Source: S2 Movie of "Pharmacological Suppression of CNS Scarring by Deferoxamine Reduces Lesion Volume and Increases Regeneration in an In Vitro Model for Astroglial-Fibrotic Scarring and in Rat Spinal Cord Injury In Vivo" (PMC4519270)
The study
The authors grow primary cortical astrocytes and meningeal fibroblasts from newborn Wistar rats as adjoining monolayers on glass, add TGF-β1 to model scarring, and test candidate scar-reducing drugs in culture and in injured rats.

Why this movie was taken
It is part of the live-imaging description of the untreated model (10 ng/ml TGF-β1, no drug). The cells are unlabelled; no fluorescent marker is described for live imaging, so colours carry no reporter information. Single field: the caption places fibroblasts on the left and astrocytes on the right, but no border is marked in the frames. The paper calls the multicellular accumulations in this model clusters. Imaging starts 24 h after TGF-β1, one image every 10 min for 8 h, at 37°C in CO2-independent medium. The file has more frames than this implies, so images are probably repeated. No clock or scale bar is visible; scale is not stated.

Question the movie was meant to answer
How do the clusters and the cells around them behave, if they change at all, during this period one day after TGF-β1?

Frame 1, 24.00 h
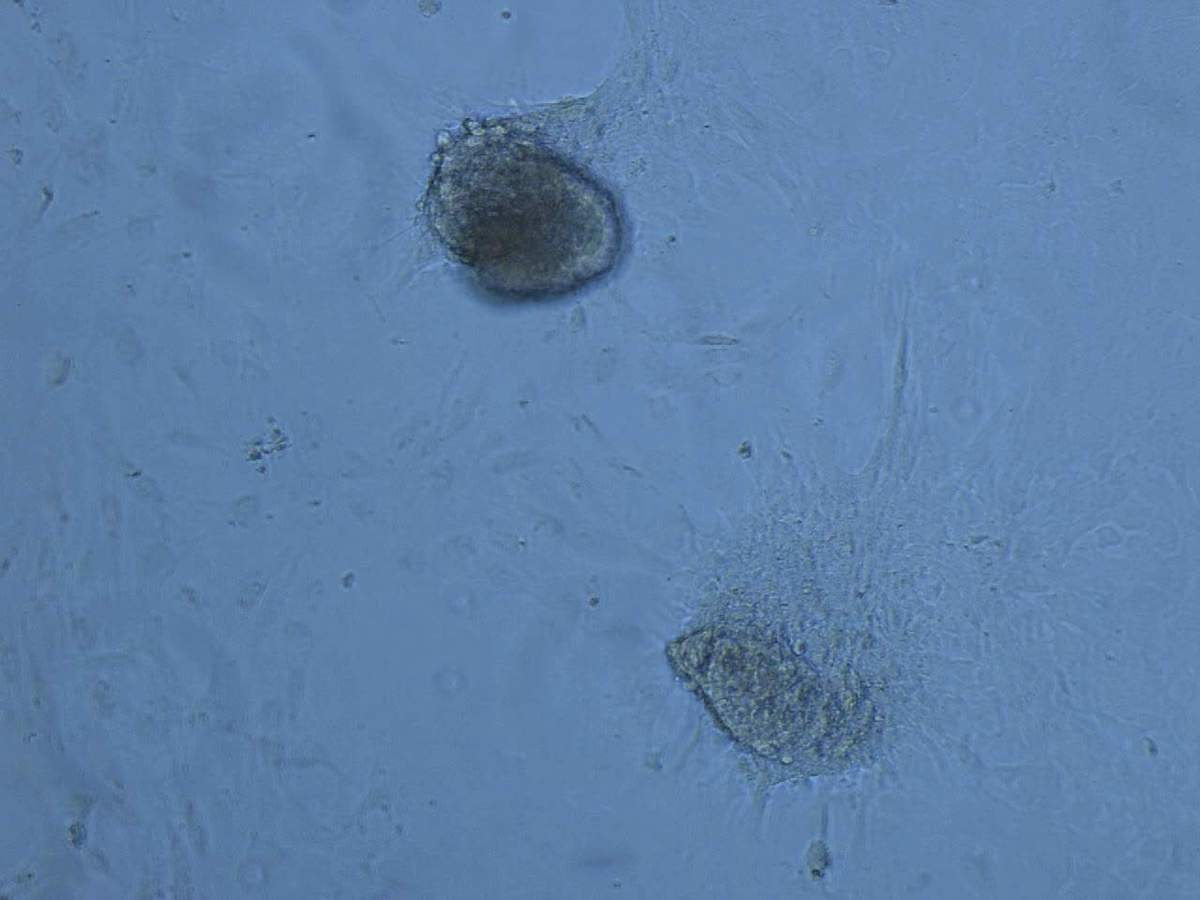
Two cell types that meet at the edge of a CNS wound share this dish: meningeal fibroblasts, on the left according to the caption, and cortical astrocytes on the right. After CNS injury, fibroblasts invade and deposit a collagen-rich core while reactive astrocytes wall it off. TGF-β1 is a major driver, acting through Smad2/3 to raise matrix production, adhesion and actomyosin contractility. The experiment asks whether clusters formed under TGF-β1 are still moving, contracting or recruiting cells a day later.

At 24 h, cells have already gathered into two multilayered clusters, which appear to be at different degrees of compaction. The upper one is so thick that it blocks most light, and its smooth, rounded margin suggests cohesive cells under surface tension, with a few rounded cells loosely held at one end. The lower one is flatter and more granular, merging on the astrocyte side into a dense fan of cells aligned toward it. A sheet anchors the upper cluster, and a narrow strand rises from the fan; their concave edges suggest tension, probably from contractile cells pulling against adhesions to the glass. Elsewhere the cells lie thin and spread. Without labels, each cluster's cell composition is unknown, and a single frame cannot distinguish active pulling from a settled arrangement.

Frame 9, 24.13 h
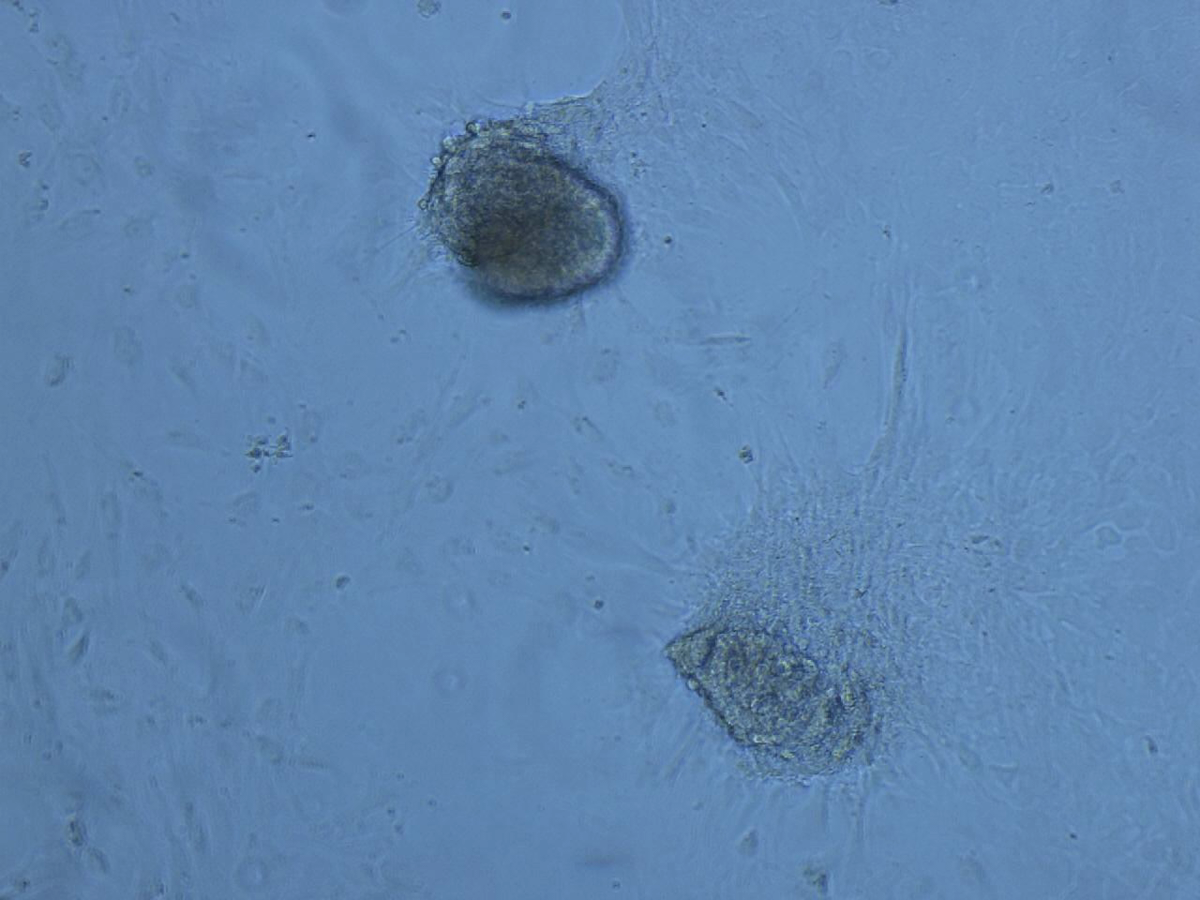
Over this interval, probably a single 10-minute step, both clusters hold their shape and position. The upper one keeps its smooth margin and its loosely held rounded cells, and the lower one keeps its pointed end, its aligned fan and the strand rising from it. Neither visibly shrinks or takes in a neighbouring cell, so nothing yet shows active compaction or recruitment.

That fits a slow balance, in which actomyosin pull within the clusters is probably resisted by cell-cell junctions, matrix and adhesions to the glass. It does not mean the cells are relaxed, because cells can keep up tension without shortening. Clusters like these would be expected to remodel over hours, so a step this short is a weak test.

The lower cluster's surface and the thin cells between the clusters look different, but focus also shifted, so this is not secure evidence of rearrangement. A few small bodies change place among cells that stay put, more likely loose debris or dead cells than migration.

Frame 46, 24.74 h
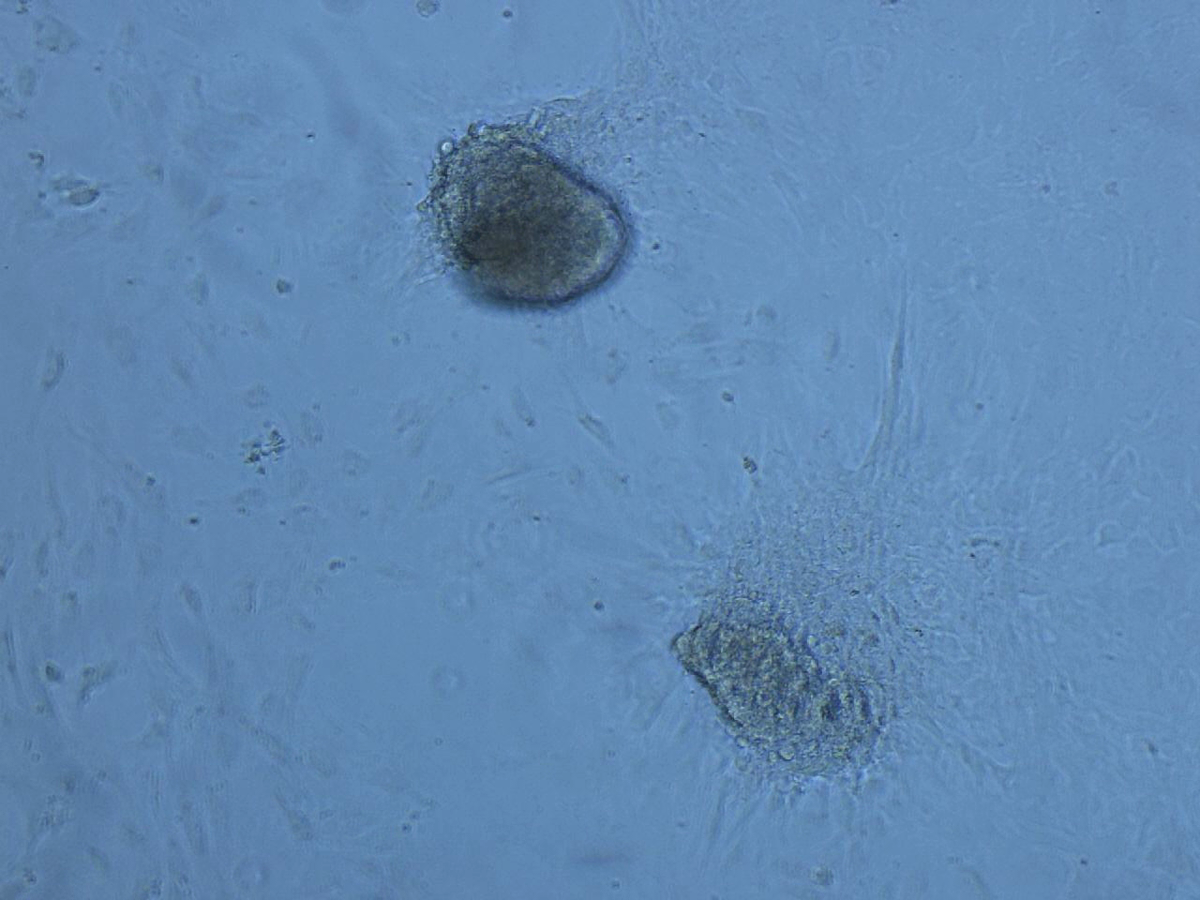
Both clusters persist as cohesive masses, but their margins are starting to remodel. The lower cluster's surface goes gradually from a pebbled layer to more ridged folds, most clearly on the astrocyte side, and its pointed end becomes slightly blunter. Cells there are probably shifting against one another and buckling under actomyosin tension, although focus changes could exaggerate the texture.

The sheet anchoring the upper cluster stays attached. Its concave edge becomes gradually fainter, and by 24.66 h only the part farther from the cluster is still smooth, while rounded cells roughen the part beside it. The bare area beyond that edge stays open, so nothing has visibly let go. The edge cells are probably losing some tension or rearranging, though focus could contribute.

The upper cluster's bulk barely changes, and no neighbouring cell visibly joins either mass. A dark, compact body that appears beside the upper cluster could be a rounded cell or settled debris, so it is not evidence of recruitment.

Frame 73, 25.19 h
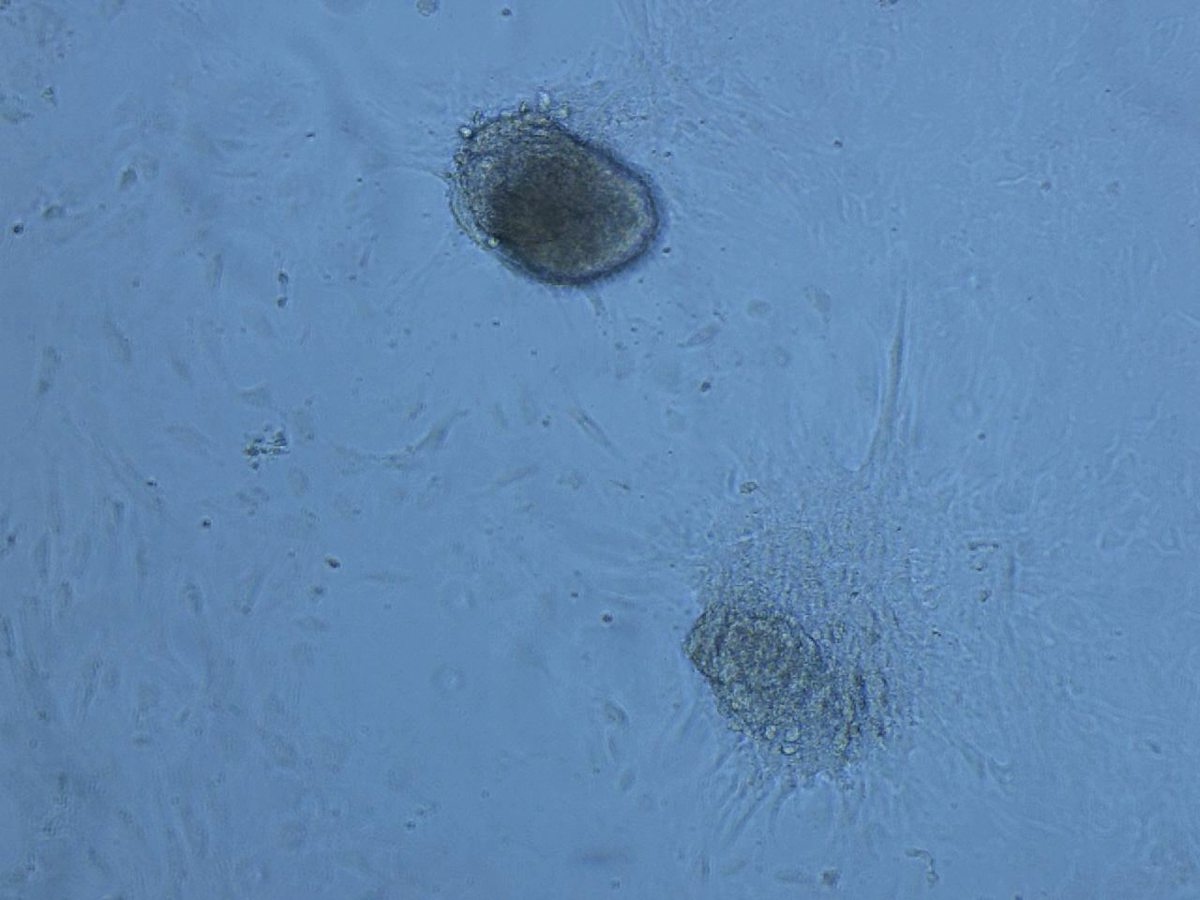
The upper cluster tears away from the cell layer on its fibroblast side and recoils as one mass toward the sheet, away from the lower cluster. It holds still until about 25.04 h, then in one step shifts by about a fifth of its own width, while the strand and nearby debris stay put. In the same step the layer behind it, continuous until then, opens into a rounded bare area. An arched process spans its upper edge, a second process runs below it, and compact, spindle-shaped cells line its far side. Contractile pull probably exceeded the fibroblast-side contacts, while the sheet on the opposite side stayed attached and drew the mass over. The cluster's bulk keeps roughly the same size, so this is displacement more than compaction.

The lower cluster changes more gradually: its point retracts, and that end rounds into a dome with rounded cells along its lower margin. Contractility and cell-cell cohesion probably drive this, although its aligned fan remains.

Spindle-shaped cells between the clusters also change shape or position, so the surrounding layer is active too, but none visibly joins a cluster.

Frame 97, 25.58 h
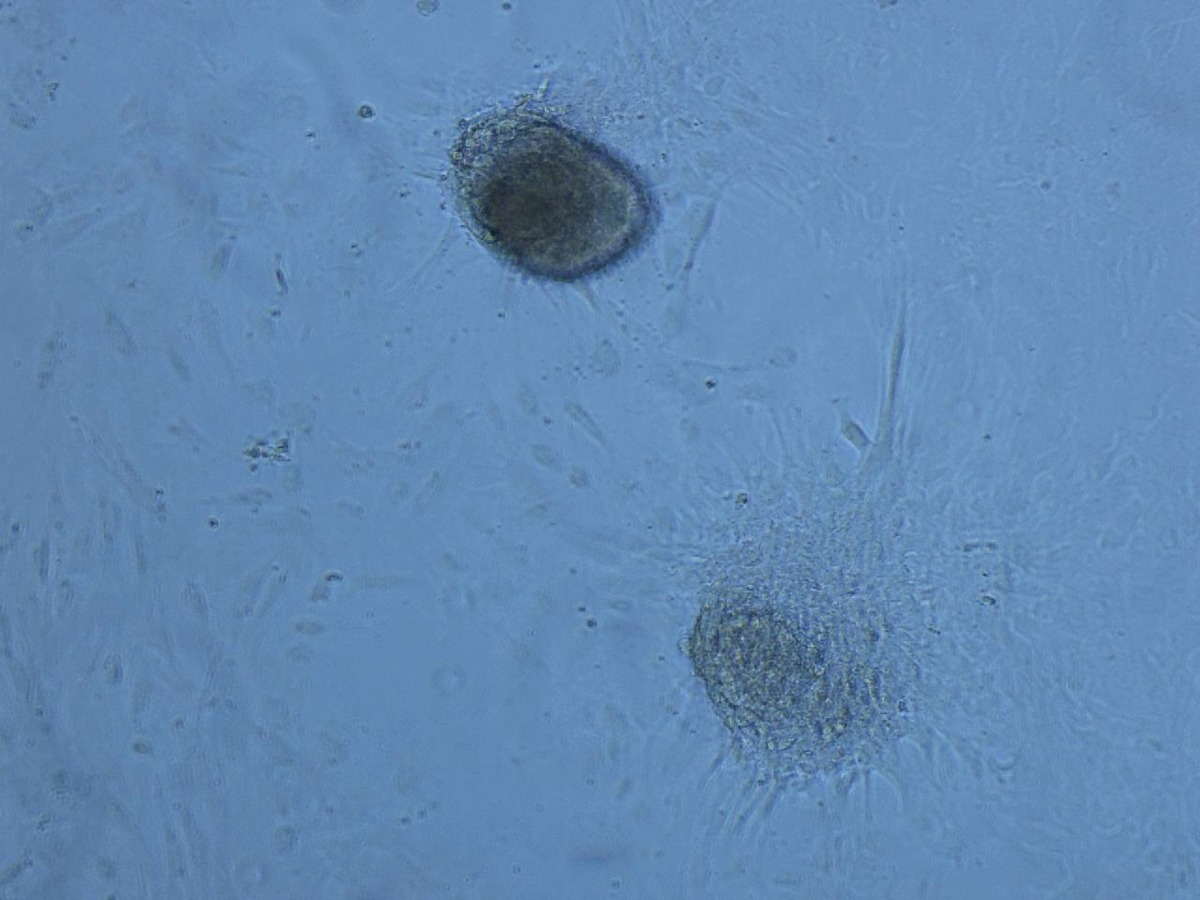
The cell layer between the upper cluster and the strand tears open. It still carries scattered, thin cells at 25.32 h; at about 25.45 h a rounded bare area has replaced them, roughly as wide as the upper cluster. Its rim is taut: dark, elongated cells line it beside the upper cluster, and a thin process with a cell body at one end spans its lower edge. The cells appear too abruptly to have migrated in, so they are probably sheet cells that recoiled when their contacts failed under actomyosin pull. The upper cluster edges slightly away from the gap in the same step, as expected if the layer had been pulling on it. By 25.58 h some rim cells are already flatter, probably respreading.

In the same step a rounded cell appears near the strand's base, then becomes wedge-shaped, suggesting detachment and respreading; no division is visible.

The upper cluster is otherwise settled, and fine processes along its lower margin suggest that it still grips its surroundings. The lower cluster keeps a blunt corner until about 25.51 h, then rounds further. Its fan persists, and neither cluster visibly incorporates a neighbour.

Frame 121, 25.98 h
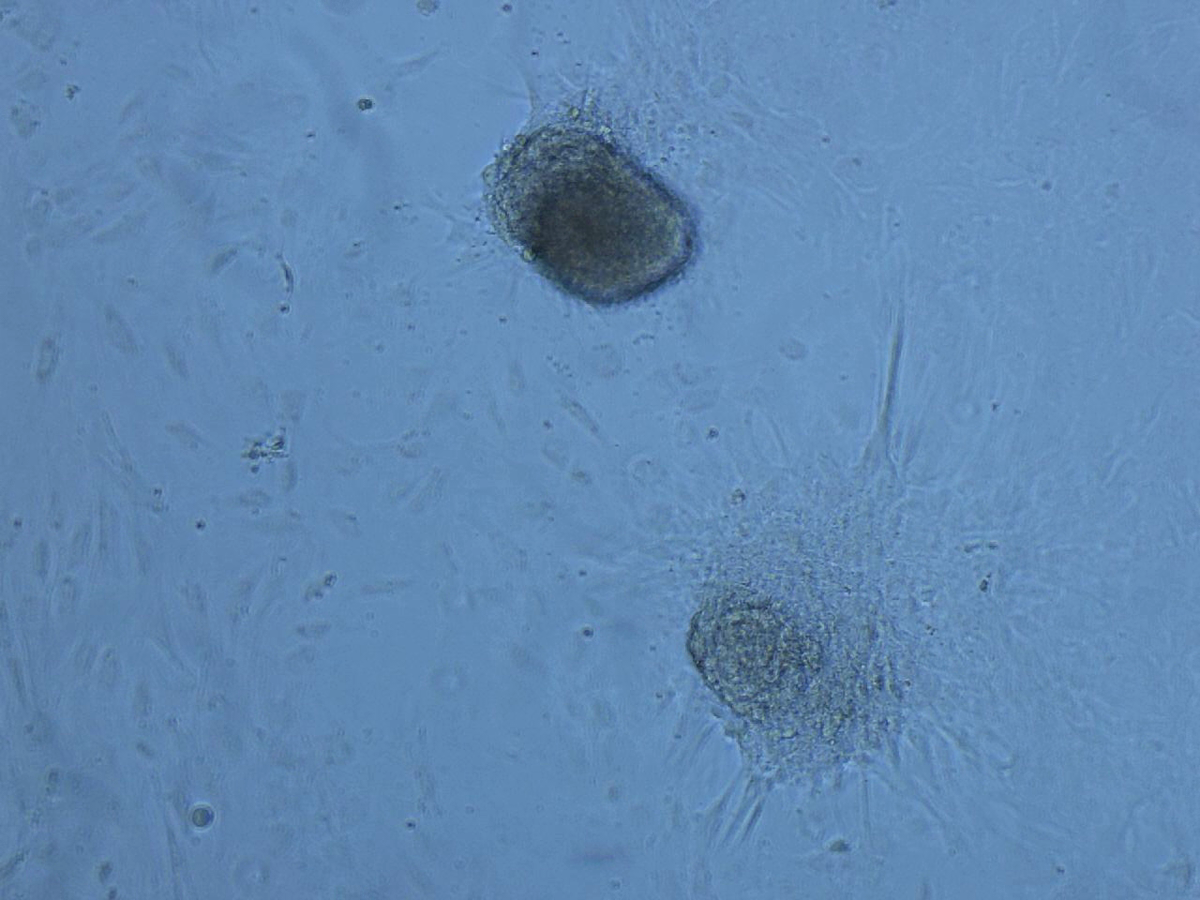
The upper cluster is moving again, so the rest described at 25.58 h was only a pause between slips. It stays put until about 25.78 h, then shifts in two steps, by 25.84 h and again by 25.98 h, toward the astrocyte side and slightly nearer the lower cluster. A process trailing from its fibroblast-side margin grows more distinct and straight after the first step and is no longer visible after the second. This suggests a tether loaded by contractile pull that then let go, although a focus change could hide so thin a process. The cluster's overall size barely changes, but its smooth upper flank flattens and indents slightly, so it deforms as it travels.

The lower cluster holds its position, with long processes splayed beneath it, consistent with firmer anchorage. The wedge-shaped cell by the strand fades by 25.71 h, by respreading or detachment. A round body appearing among the fibroblasts at 25.84 h could be a rounded cell or debris. No cell visibly joins either cluster.

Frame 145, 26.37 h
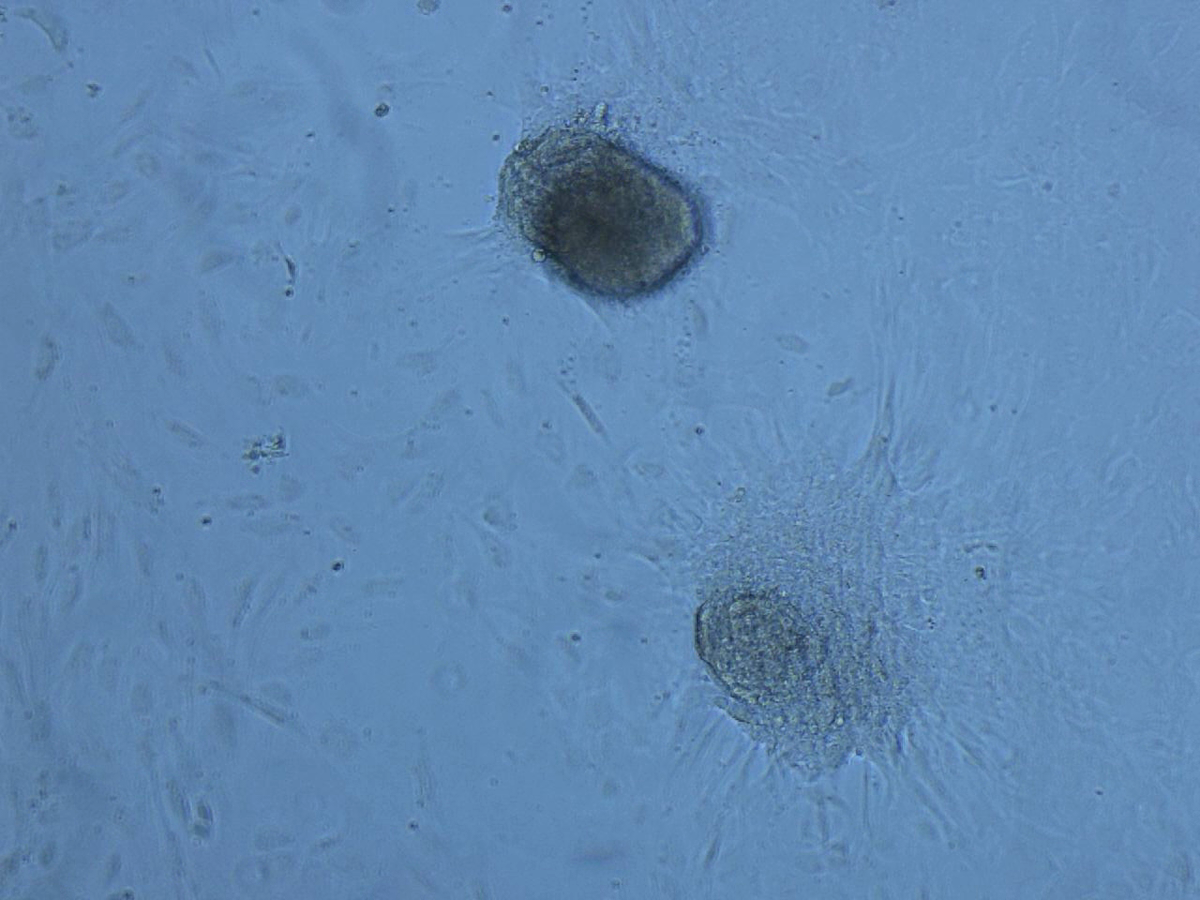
The cells tethering the lower cluster are giving way or remodelling. The strand above its fan is thick until 26.04 h, then thins abruptly by 26.11 h, leaving a fine process and a small cell-like swelling at its base. Detachment and recoil of a tensioned cell would fit that speed, though the far end letting go is not visible. Most of the dark processes beneath the cluster also fade by 26.24 h, and its fibroblast-side corner rounds into a smooth dome. Cohesion and contractility are probably winning over local adhesion, although the fan persists.

The upper cluster mostly holds still, then shifts slightly toward the astrocyte side by 26.37 h, its outline more angular. Fine processes are again visible on its fibroblast side, so the tether loss suggested at 25.98 h was not complete release.

Among the fibroblasts, the round body noted at 25.84 h becomes two adjoining bodies that then lengthen. This suggests a dividing cell rather than debris, but chromosomes and a cleavage furrow are not resolved. Neither cluster visibly gains a cell.

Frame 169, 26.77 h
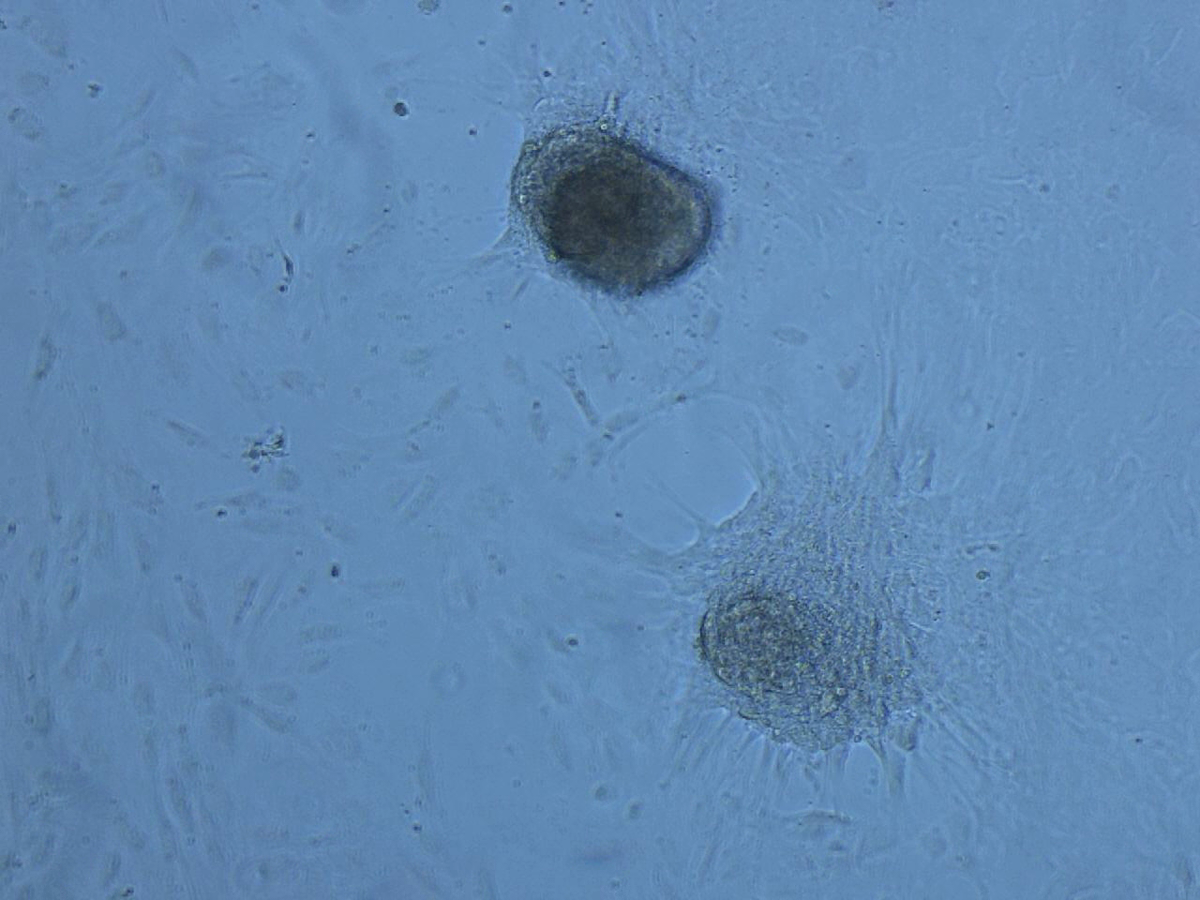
The cell layer between the clusters tears open again, this time against the lower cluster's fan. It looks continuous there through 26.57 h, then by 26.63 h a rounded gap lies against the fan, and by 26.77 h it has widened toward the lower cluster. A hole that opens within one imaging step and rounds its rim fits a contractile sheet recoiling after cell-cell or cell-glass contacts fail; migration alone would be slower. Compact cells linked by thin processes appear on the upper rim at 26.63 h, then become thin and less distinct, probably as tension stretches them along the edge. The fan's rim gathers into smooth concave arcs between anchored points.

The lower cluster's underside also draws up and rounds, suggesting compaction. The upper cluster creeps slightly toward the astrocyte side while a wedge-shaped tether sharpens on its fibroblast side, as expected if it is still being loaded. Among the fibroblasts, the paired bodies no longer stand out as rounded cells, which respreading daughters would explain.

